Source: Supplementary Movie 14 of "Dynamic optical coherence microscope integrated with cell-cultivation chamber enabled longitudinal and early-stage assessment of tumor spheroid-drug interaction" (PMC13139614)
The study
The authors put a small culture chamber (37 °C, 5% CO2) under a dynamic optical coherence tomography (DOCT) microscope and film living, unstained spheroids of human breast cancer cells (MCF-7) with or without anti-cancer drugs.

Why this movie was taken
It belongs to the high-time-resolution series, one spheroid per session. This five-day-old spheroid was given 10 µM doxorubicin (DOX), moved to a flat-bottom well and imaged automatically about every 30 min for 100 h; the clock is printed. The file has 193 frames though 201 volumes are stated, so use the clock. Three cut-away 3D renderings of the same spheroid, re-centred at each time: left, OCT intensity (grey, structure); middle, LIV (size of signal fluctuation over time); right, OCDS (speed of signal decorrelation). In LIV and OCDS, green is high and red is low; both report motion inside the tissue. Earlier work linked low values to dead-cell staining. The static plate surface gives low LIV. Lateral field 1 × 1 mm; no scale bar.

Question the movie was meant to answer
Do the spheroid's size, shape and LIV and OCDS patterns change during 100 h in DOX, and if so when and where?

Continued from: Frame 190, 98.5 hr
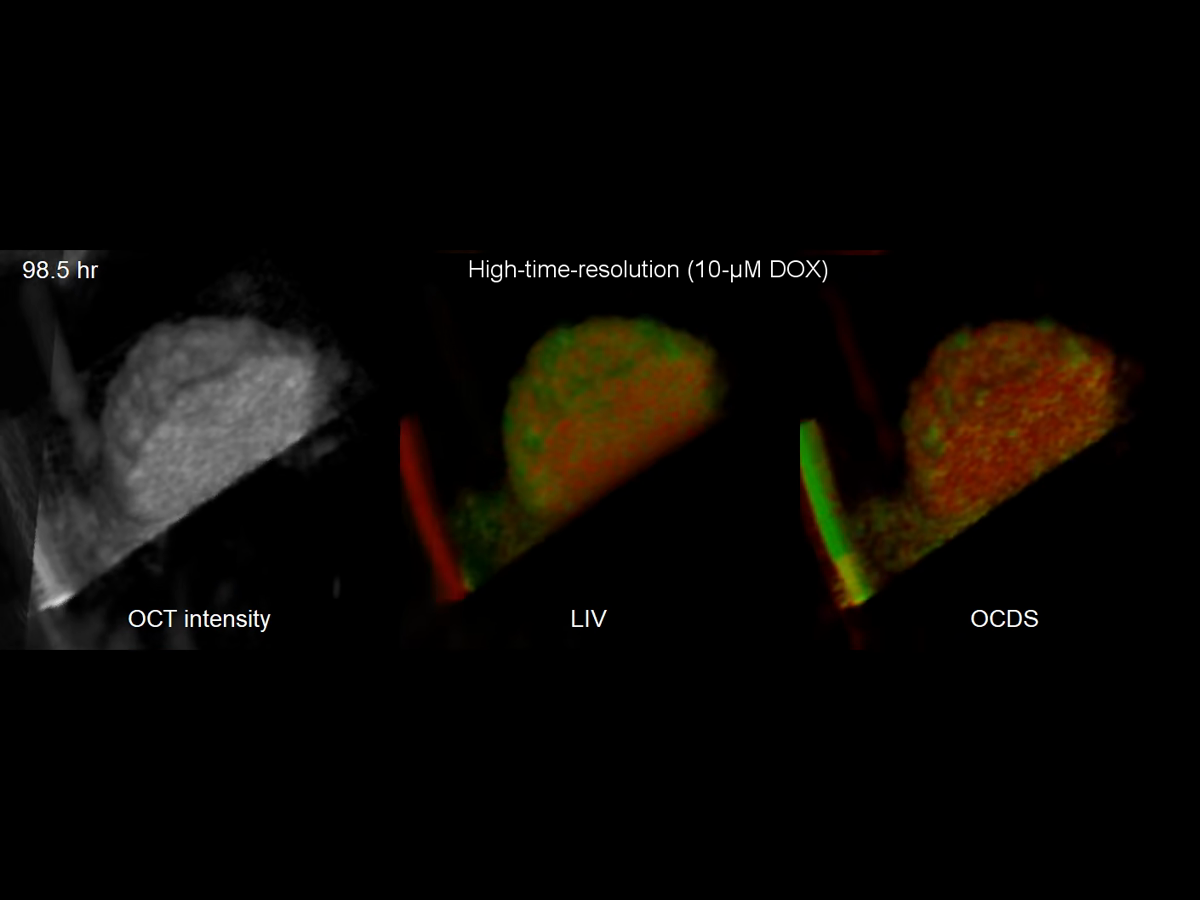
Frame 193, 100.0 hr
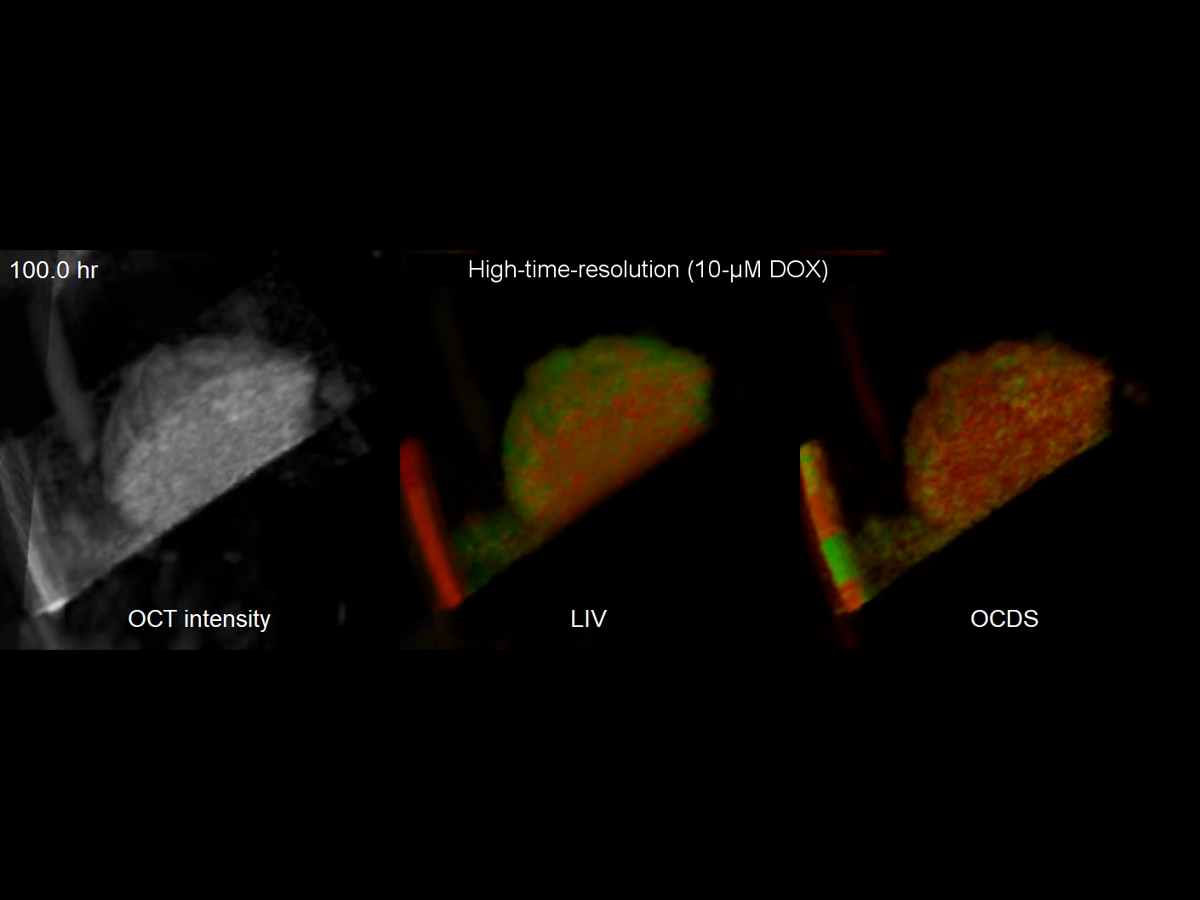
The spheroid's cells remain slow almost throughout at 100 h, with no sign of recovery. OCDS stays low across the cut face and outer surface, with only flickering faster flecks; one faster patch near the flank persists to 99.5 h and is not seen at 100 h, when less of the surface is in view. LIV remains low to intermediate inside but higher in many outer cells, so some transport may persist there, or loosened cells may be moving passively.

The spheroid looks lower and smoother only at 100 h, but its cut face is as large as ever, so a shifted cut, not shrinkage, explains it. The small clump off the flank away from the well wall has been nearby for many hours and now merely stands clear. The tissue remains one mass.

Over the 100 h the cut face shrank slightly until about 42 h, then nearly doubled. Fluctuation strength fell early across the tissue beneath the surface; slowing came later, first inside and then at the rim. The untreated spheroid also developed a slow core, but stayed smooth, grew from the start and kept a fast surface. Loss of motion in outer cells, early failure to grow and the bumpy enlargement therefore probably reflect doxorubicin, while poor supply can explain much of the core. Death is not shown.

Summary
An MCF-7 spheroid is an avascular ball of cells joined largely by E-cadherin. Oxygen, nutrients and drug must diffuse inward, while ATP-driven transport keeps organelles and membranes moving. Doxorubicin breaks DNA through topoisomerase II, and MCF-7 cells, lacking caspase-3, often arrest and die slowly.

The treated spheroid does not grow: its cut face shrinks by about 15% by 42 h, recovers its starting size by about 60 h and is more than 80% larger at 100 h, with a folded, bumpy surface from about 56 h. LIV slips across the cut face from the first day, core and margin alike; the outer surface holds its LIV to about 42 h, falls until about 80 h, then levels off. OCDS stays high to about 40 h, then falls: low values form a central zone by 46-50 h, fill half of the core by 53 h, cover half of the outer surface by about 80 h and nearly everything by 98.5-100 h. Loose material collects beside the base from 22 h. The tissue never breaks apart.

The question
Yes, all of them change. Size falls slightly to 42 h and then rises steadily; shape is smooth at first, folded by 56-58 h and bumpy later. LIV weakens first and broadly beneath the surface, least in the outermost cells. OCDS falls later, first inside (44-50 h) and gradually at the rim and surface (from about 42 h, plain by 80-86 h). The whole outline varies with the cut and is a poor guide to size; the cut face is steadier. Signal loss with depth may exaggerate low values toward the base, and 58-62.5 h was not imaged.

The untreated spheroid of the same series separates some causes. It grew smoothly from the start to about twice its cut-face area, formed a slow core from about 30 h, and kept a fast surface and a high-LIV upper margin for most of the time. So a slow core is not specific to doxorubicin; failure to grow, early LIV loss at the margin, surface slowing and bumpy swelling probably are. With one spheroid each, this is not proof, and death is not shown. In earlier work, 10 µM doxorubicin also swelled MCF-7 spheroids, and their OCDS layers matched live/dead staining (PMC10858208).

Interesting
First, LIV and OCDS separate in time and place: weaker fluctuations precede slowing by a day, and at 100 h outer cells keep higher LIV while OCDS is low. Fewer organelles may move before transport slows, or loosened cells may move passively. The separation is fairly certain; its meaning is not. Following ATP and mitochondrial reporters during DOCT, then fixing spheroids as a motionless control, would test it.

Second, the spheroid shrinks and then enlarges as motion fails, while its tissue scatters less light. Arrest with cell loss or compaction, followed by water uptake, enlarged arrested cells or weakened junctions, could explain this. I am fairly sure of the size course and unsure of the cause. Whole-volume segmentation, with sections stained for cell size, E-cadherin, Ki-67 and senescence markers, would separate them.

Third, slowing starts inside with or without drug, but only the treated spheroid loses its fast surface. Poor supply may slow the core and doxorubicin the rest. I am fairly sure of the contrast, less of the cause. Replicate pairs, raised oxygen, doxorubicin fluorescence, and γH2AX and hypoxia staining in sections at 24-60 h would test this.

